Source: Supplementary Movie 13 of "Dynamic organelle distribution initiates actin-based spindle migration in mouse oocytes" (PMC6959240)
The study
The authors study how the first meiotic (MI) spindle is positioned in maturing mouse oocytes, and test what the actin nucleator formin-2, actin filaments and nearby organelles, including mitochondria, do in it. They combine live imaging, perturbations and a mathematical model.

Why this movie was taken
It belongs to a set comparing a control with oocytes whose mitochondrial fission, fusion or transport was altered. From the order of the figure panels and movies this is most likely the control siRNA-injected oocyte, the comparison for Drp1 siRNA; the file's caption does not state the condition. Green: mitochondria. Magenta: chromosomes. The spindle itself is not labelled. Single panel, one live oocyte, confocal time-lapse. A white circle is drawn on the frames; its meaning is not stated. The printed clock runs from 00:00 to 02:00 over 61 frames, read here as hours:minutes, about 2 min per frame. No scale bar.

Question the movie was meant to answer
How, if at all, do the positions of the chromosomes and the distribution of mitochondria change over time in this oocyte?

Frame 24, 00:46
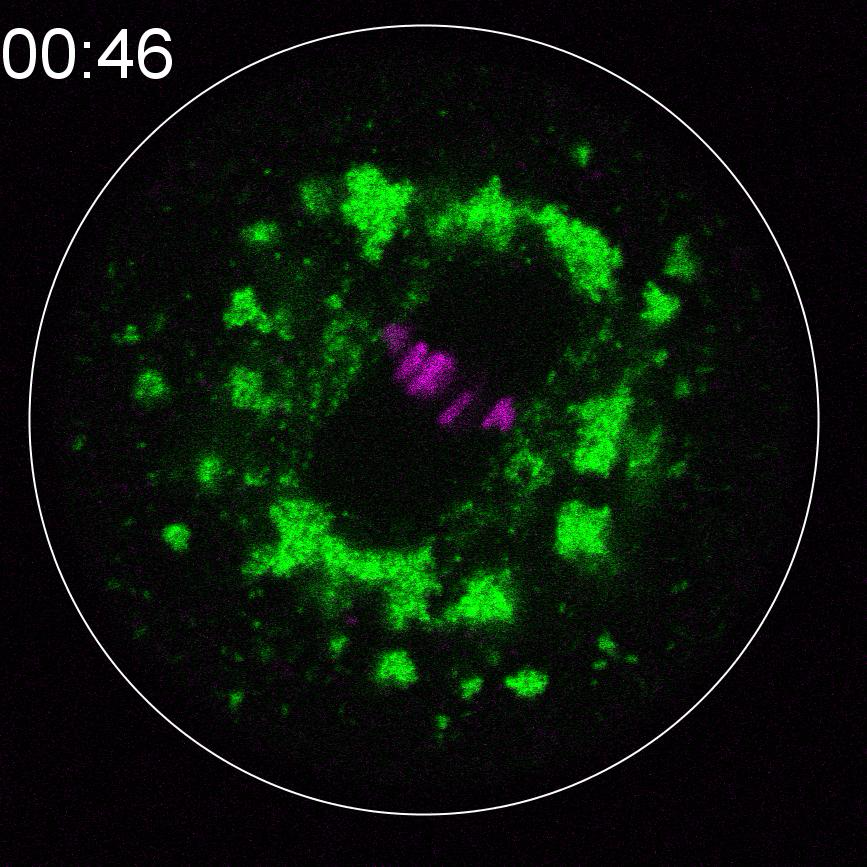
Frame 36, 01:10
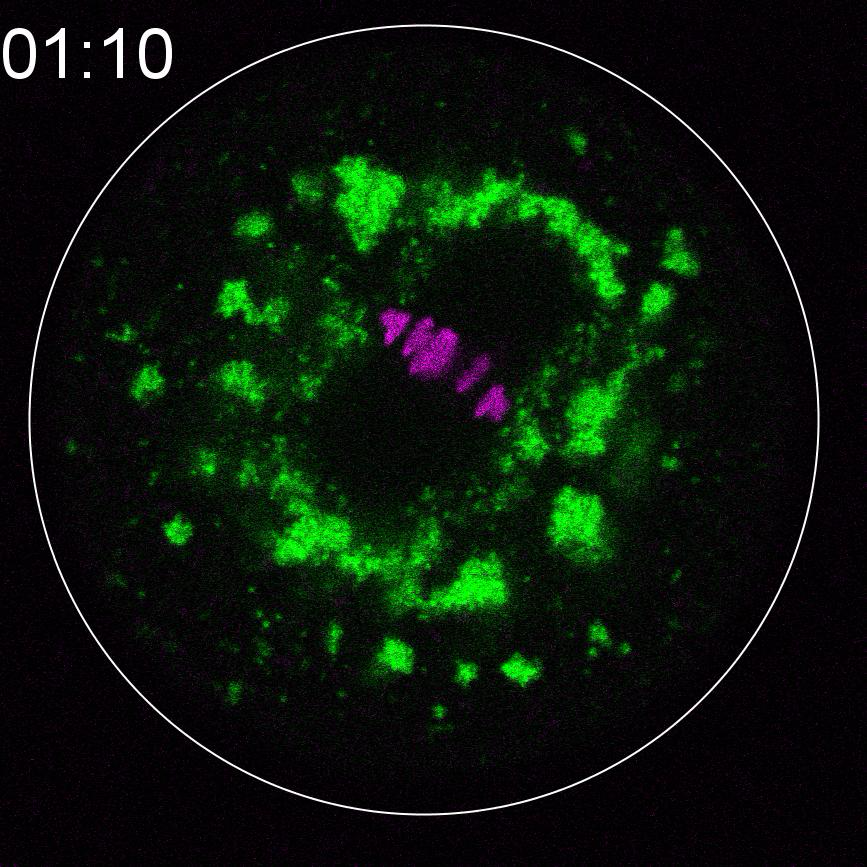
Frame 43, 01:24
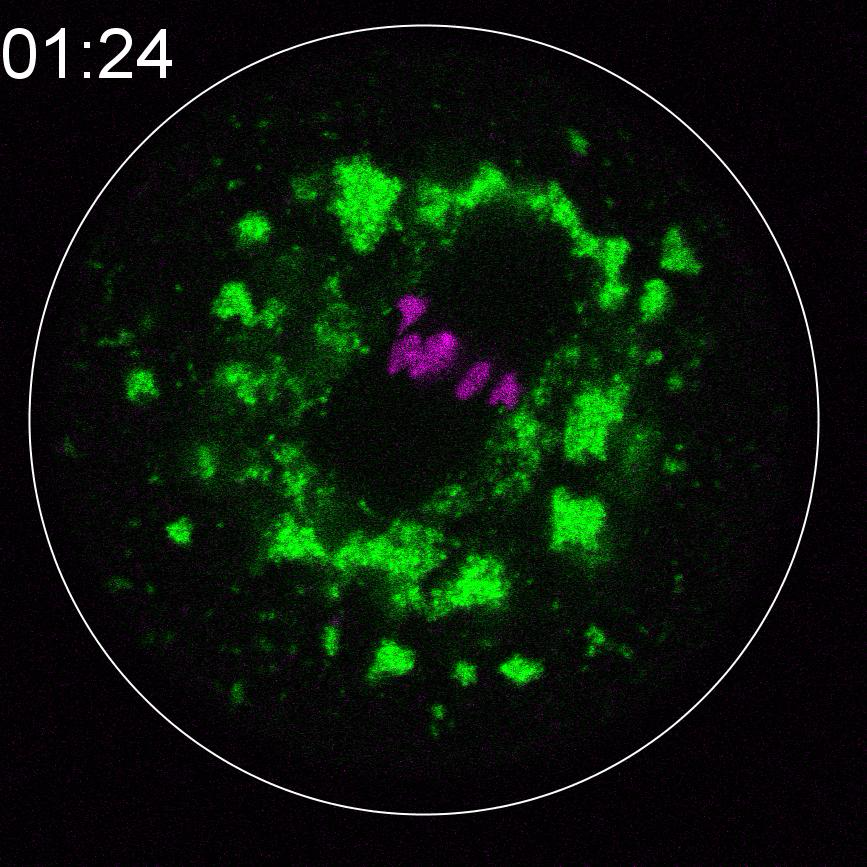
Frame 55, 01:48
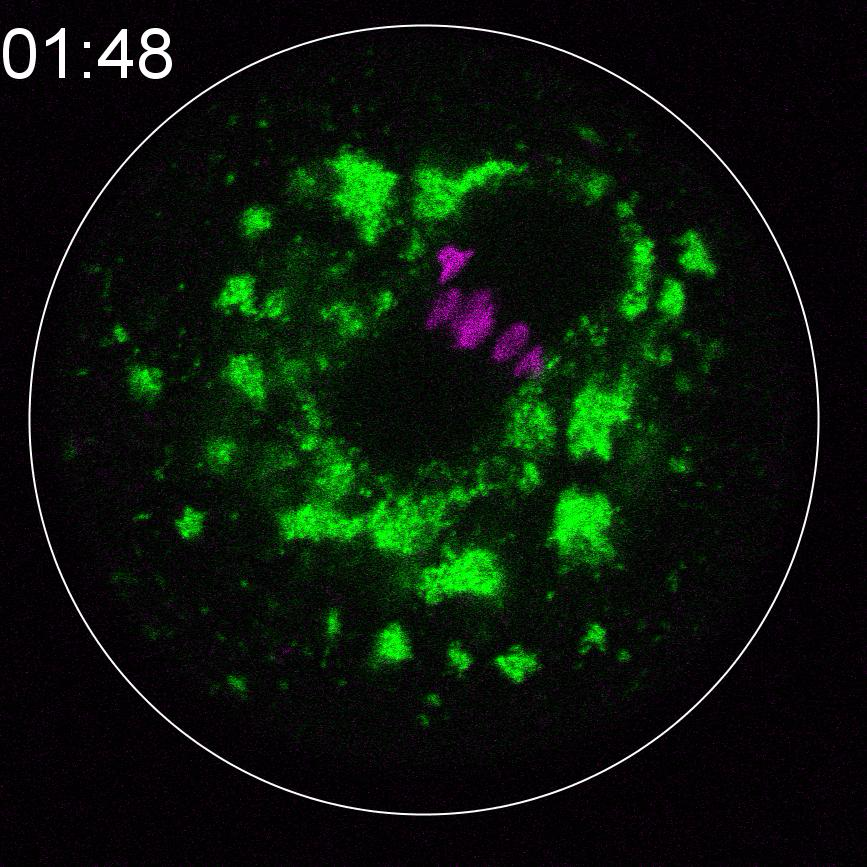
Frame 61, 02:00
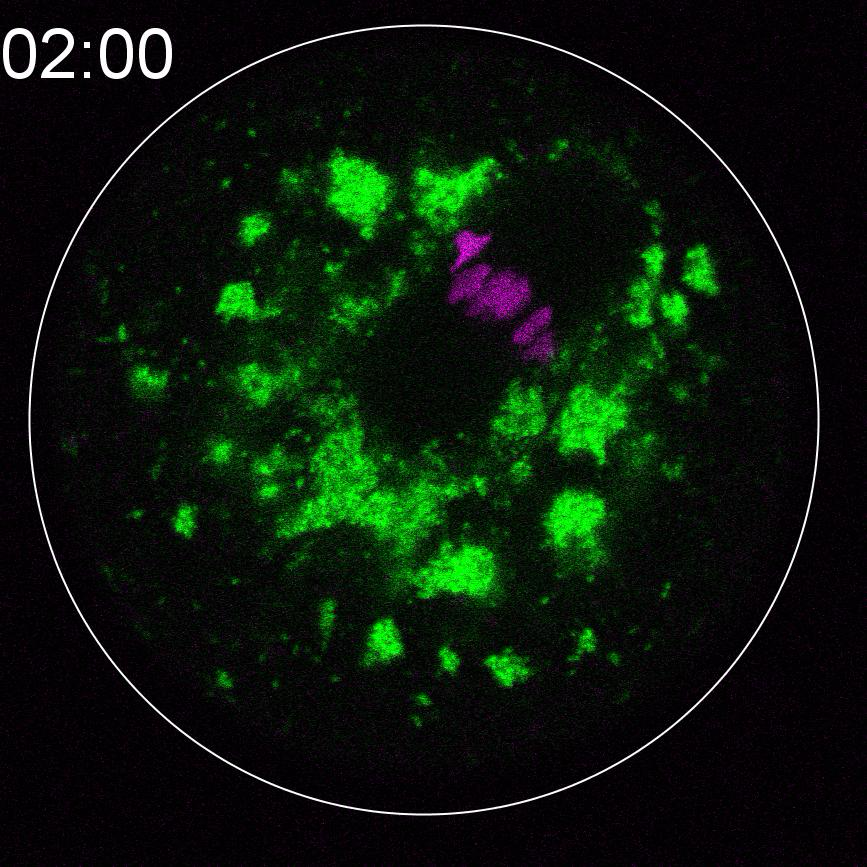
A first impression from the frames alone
The late migration 'burst' is uneven: middle bivalents catch up with end bivalents that already led. Seen by eye in the close-ups: between 01:52 and 01:56 the middle bivalents advance roughly 5% of the cell diameter, while the two end ones advance only about 1.5–2%. The gap beside the leading end bivalent closes and the bowed row straightens. Over the same minutes the thin leading mitochondrial trace in the kymograph moves outward smoothly, with no matching jump. Inference: part of the step is bivalents sliding along the spindle, not a lurch of the whole spindle. This weakens Note 10, which read the burst as fluctuating net force on the spindle. Chromosome position alone may therefore exaggerate how jerky migration is.

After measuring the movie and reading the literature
Spindle region jumps; edge chromosomes lag once
In one jump of one maturing mouse egg cell the middle chromosomes moved further than the two at the ends of the row, but the mitochondria-free space around the spindle jumped forward in the same four minutes, so most of the jump looks like the spindle moving rather than chromosomes sliding along it.

This report rests on one event in one oocyte, with no labelled spindle. The decisive test, pole tracking in 3D, cannot be run here.

The uneven jump is real in the image. Between 01:52 and 01:56 the middle bivalents advance about 29 px along the migration axis and the two end ones about 10, stable over five segmentation settings, after whole-field motion is removed. By the figure's scale bar this is roughly 2.5 and 0.9 um. The bowed row straightens. The slim middle bivalent keeps its form, so a swap is unlikely for it.

The claim of a smooth mitochondrial border fails. The supplied kymograph runs vertically across the flank. Along the migration axis the borders ahead and behind advance 27 and 26 px by threshold, and 18 and 17 px by profile matching without a threshold. Usual two-frame steps are about 4-10. The spindle-sized space therefore jumped at the same time, and sliding along a still spindle is not supported. The lower estimate leaves room for a small forward shift of the middle bivalents within the space. The end bivalents lagged behind both; over the wider window 55->61 the borders gain 43 and 39 px, the middle cluster 45 and the ends 27 and 22.

The lag is not a rule. Of three separate steps, only this one shows it: at 47->49 the ends moved further than the middle, and at 53->55 about equally. The lower-right end had jumped one frame earlier and then stalled. The bow also changes at times without advance, and is unrelated to speed outside this event. No other opened movie could test it (0 of 4).

A false source of jerkiness was found: the whole field shifts on an 8-min cycle, giving 5.3 of the 26.4 px raw mean step. Centroids from this movie should be corrected for it. The corrected mean step, 21 px, lies within the range for the cavity (17-27), so there is no sign that chromosome position exaggerates this step.

Depth is the main doubt. Cavity length stays at 331-335 px and peripheral clusters look unchanged, which argues against simple refocusing, but a tilt of the spindle alone is not excluded.

The source paper averages chromosome centroids and shows irregular advances of single spindles in Supplementary Fig. 4; this oocyte is its Fig. 4j control. It does not compare bivalents in what I read. What remains new is a single instance of end bivalents lagging, its cause untested. Interest is low.

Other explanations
1. Middle bivalents mainly slide on a nearly still spindle (first reader): about 8%. For: motion is unequal, and up to 12 px of the middle's 29 may be relative to the cavity. Against: both borders advanced 17-27 px; the smooth border came from a vertical line across the flank.
2. Mixed: spindle moves and the middle bivalents also shift forward a little within it: about 12%. Fits the profile-match values; below the accuracy of this movie.
3. Rotation or depth change of a tilted spindle in one optical section: about 20%. For: blobs brighten and dim; 2-um sections; apparently one plane. Against: cavity length steady, width changes small and within those of other frames, peripheral clusters correlate as usual (0.92, 0.94), the step does not reverse. Not excluded.
4. Coincident bending of the row: about 4% as full account, but likely contributes. The bow fell 43.5 to -1.8 in frames 28-32 without net advance; bow change and advance do not correlate outside this event (-0.06).
5. Frame jitter alone: about 1%. Rigid, and 21 px of mean step remain.

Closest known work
Nearest opened: PMC6959240 (source). Same: spindle advances inside its mitochondrial surround, irregularly in single oocytes (Supplementary Fig. 4). Different: no bivalent is followed on its own. PMC11423871 (passages opened): arrangement of chromosomes across the plate in MII spindles; not motion along the axis during MI migration. Seen only as abstracts: PMC8077531 (F-actin cage and spindle positioning), PMC11095938 (FMNL2, spindle migration and organelles). PMC3575534 is not in the open collection, untested. Left as new: one instance of end bivalents lagging while the middle ones and cavity advance. Seven searches found no such report, which is a limited search.

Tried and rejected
Whole-frame registration: locked to zero by the drawn circle; peripheral mitochondria used instead. 8-min cycle in image content, corrected chromosome position or bow: not found. General link of bow change with advance: not found. General rule that ends lag in steps: came out against it, 1 of 3. Exact match of cavity and middle bivalents (27 against 29): depends on threshold; 17-18 without one. Bow in Movies 1, 9, 14: axis and focus too uncertain.

